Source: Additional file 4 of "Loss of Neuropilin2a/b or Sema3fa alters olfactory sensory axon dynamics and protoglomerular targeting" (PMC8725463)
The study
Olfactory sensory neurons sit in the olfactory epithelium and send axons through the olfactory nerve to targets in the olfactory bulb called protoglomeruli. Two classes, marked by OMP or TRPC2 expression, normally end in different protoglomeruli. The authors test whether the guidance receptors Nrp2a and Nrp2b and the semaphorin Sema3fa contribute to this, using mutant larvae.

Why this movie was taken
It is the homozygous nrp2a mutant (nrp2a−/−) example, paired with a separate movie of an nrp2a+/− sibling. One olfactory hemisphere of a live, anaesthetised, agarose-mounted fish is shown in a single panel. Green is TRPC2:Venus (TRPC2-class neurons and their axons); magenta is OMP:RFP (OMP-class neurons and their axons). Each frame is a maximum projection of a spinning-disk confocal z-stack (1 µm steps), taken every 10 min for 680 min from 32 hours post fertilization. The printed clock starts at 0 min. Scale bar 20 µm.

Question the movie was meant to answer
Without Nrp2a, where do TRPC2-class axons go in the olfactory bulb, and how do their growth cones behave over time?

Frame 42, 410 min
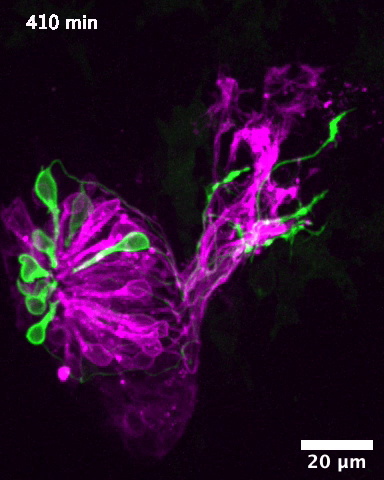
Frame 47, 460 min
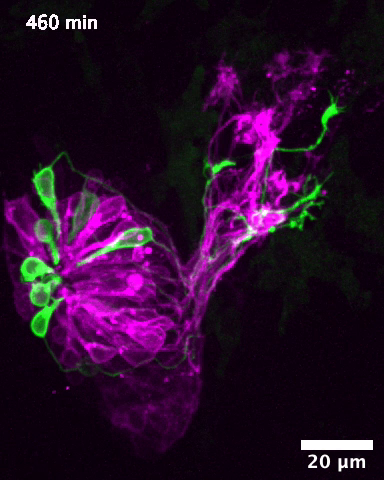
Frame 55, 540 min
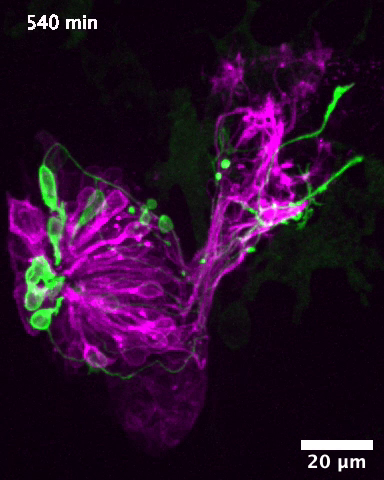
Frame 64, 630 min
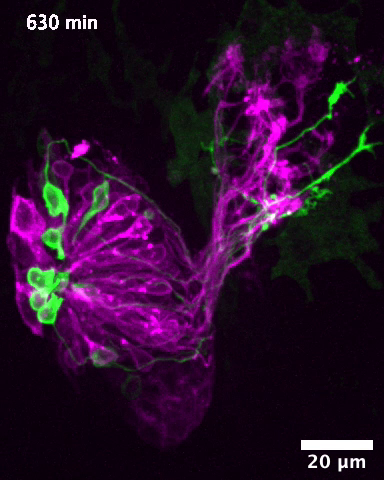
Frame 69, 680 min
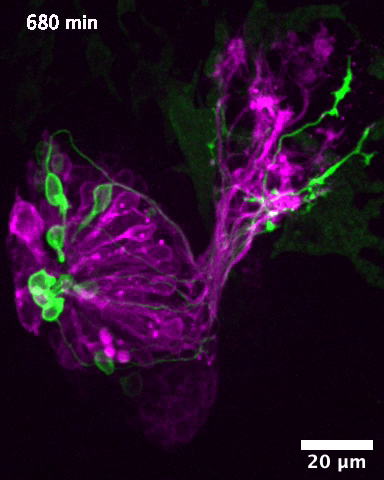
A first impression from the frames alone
A small spiky TRPC2 process stays mobile where the deep axon fragmented, with no obvious shaft. Seen: as the deep axon breaks into spheres, a small Y-shaped Venus process remains beside the remnant. It changes its spikes between frames up to 680 min, while the neighbouring sphere fades. No shaft clearly links it to the nerve. Inference: it could be the growth cone of another TRPC2 axon that had followed the dead one, a severed fragment still making filopodia about 150 min after its soma broke up, or debris held in an unlabelled moving cell. A living orphan fragment would mean that axon and soma breakdown are partly independent.

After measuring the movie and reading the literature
Spiky remnant is probably a living neighbour's tip
The small moving green process left where one nerve fibre broke up has a thin stalk leading back to the nerve, and a similar structure was there before the break-up, so it is most likely the growing tip of a living neighbour and not an orphan fragment.

Limits first: this is one process in one fish, seen in a maximum projection. Its shaft cannot be followed to a single soma, and two structures at different depths could overlap.

In this nrp2a mutant a bright TRPC2 neuron breaks up at clock 510-520 min, and its growth cone in the bulb collapses into spheres. The first reader noticed a small spiky green process left there, still changing at 680 min with no visible shaft, and listed three readings: another axon's growth cone, a severed living tip, or debris in a moving cell.

The process is real and stays bright for about 160 min after the soma breaks up, while the sphere touching it fades to about a fifth. Its spikes change by eye, but an overlap measure separates it only weakly from a static axon (median 0.34 against 0.46).

The missing shaft is the part that does not hold. With raised gain, a thin green line runs from process and sphere into the nerve in frames 62-69. A ridge is found at 46 of 48 sampled positions there, against 18 of 48 in a null window, with contrast about 40 over 14-25. Against this, tracing failed in frame 61, sphere glare spoils frames 56-60, and an OMP axon merges with the line lower down, though bleed-through is too weak to make it.

A second green structure also lay beside the doomed growth cone before it died, in 11 of 11 frames 44-54. Frames 55-57 are too crowded to prove it is the same one.

The best reading is ordinary: the tip of a living neighbouring TRPC2 axon, with dead-axon debris on it, about 80%. A living severed fragment is about 7%, debris in a phagocyte 7%, and a side branch of the axon above 6%. A faint green patch and dark voids nearby hint that another cell is clearing the sphere, but no phagocyte marker tests this.

None of three other movies shows a detached motile process. The one usable death, in file 5, leaves beads that are largely gone by about 100 min, with no spiky leftover seen.

The source paper already reports OSN death with axon fragmentation, naming this file, and dynamic TRPC2 growth cones. Fig. 6 does not mark the process. Cut zebrafish axons are known to stay intact for about 3 h. Nothing here shows that axon and soma breakdown are independent. Low interest.

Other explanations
1. Severed living fragment of the dead axon still making filopodia (about 7%). For: same site, sphere attached, shaft not demonstrable in frames 56-61, and the process-shaft link could be a projection overlap. Against: shaft later, second structure before death, no fading over about 160 min; beads in the one comparable death (file 5) were largely gone about 100 min after soma break-up.
2. Debris in or on an unlabelled or dim phagocyte (about 7%). For: a faint green mobile patch and dark voids beside process and sphere, and the sphere may well be being cleared. Against: branched, spiky, on a shaft, not fading.
3. Side branch of the thin horizontal TRPC2 axon above (about 6%). For: they touch in frames 54-56, 62, 66. Against: apart in 60, 61, 65, 67, and the process has a shaft below. This too would be a living neighbour.
Artefact: no near-duplicate frames; red bleed-through too weak.

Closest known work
Nearest: PMC8725463 (opened, the source): same death and axon fragmentation, dynamic TRPC2 growth cones. Left over: only the unmentioned detail that one spiky process stays beside one dead axon. PMC3780720 (opened, passages): cut zebrafish lateral-line axons stay intact about 3 h, fragment, and are cleared from about 5 h; same in that detached axon outlasts its link to the soma, differs in being axotomy, with no motile orphan growth cone in the passages read. PMC5637265 (opened, passages): OSN target map, nothing on this. Dynes and Ngai, cited by the source for OSN apoptosis with axon degeneration: not opened. PMC4553390, PMC4109997: search abstracts only, clearance or glial response to dying zebrafish neurons or axons.

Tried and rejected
Automatic bead counter in four movies: did not single out the death clearly (main movie peak 9 at frame 56, but up to 10 in file 6 with no visible break-up), so not used. IoU motility: does not separate the process well from a static axon. Sham-path fraction: poor discrimination. Shaft trace in frame 61 failed. Following the shaft to one soma: lost in the crowded nerve. Duplicate-frame and bleed-through checks: no artefact. Six literature searches: no direct match in a limited open index.

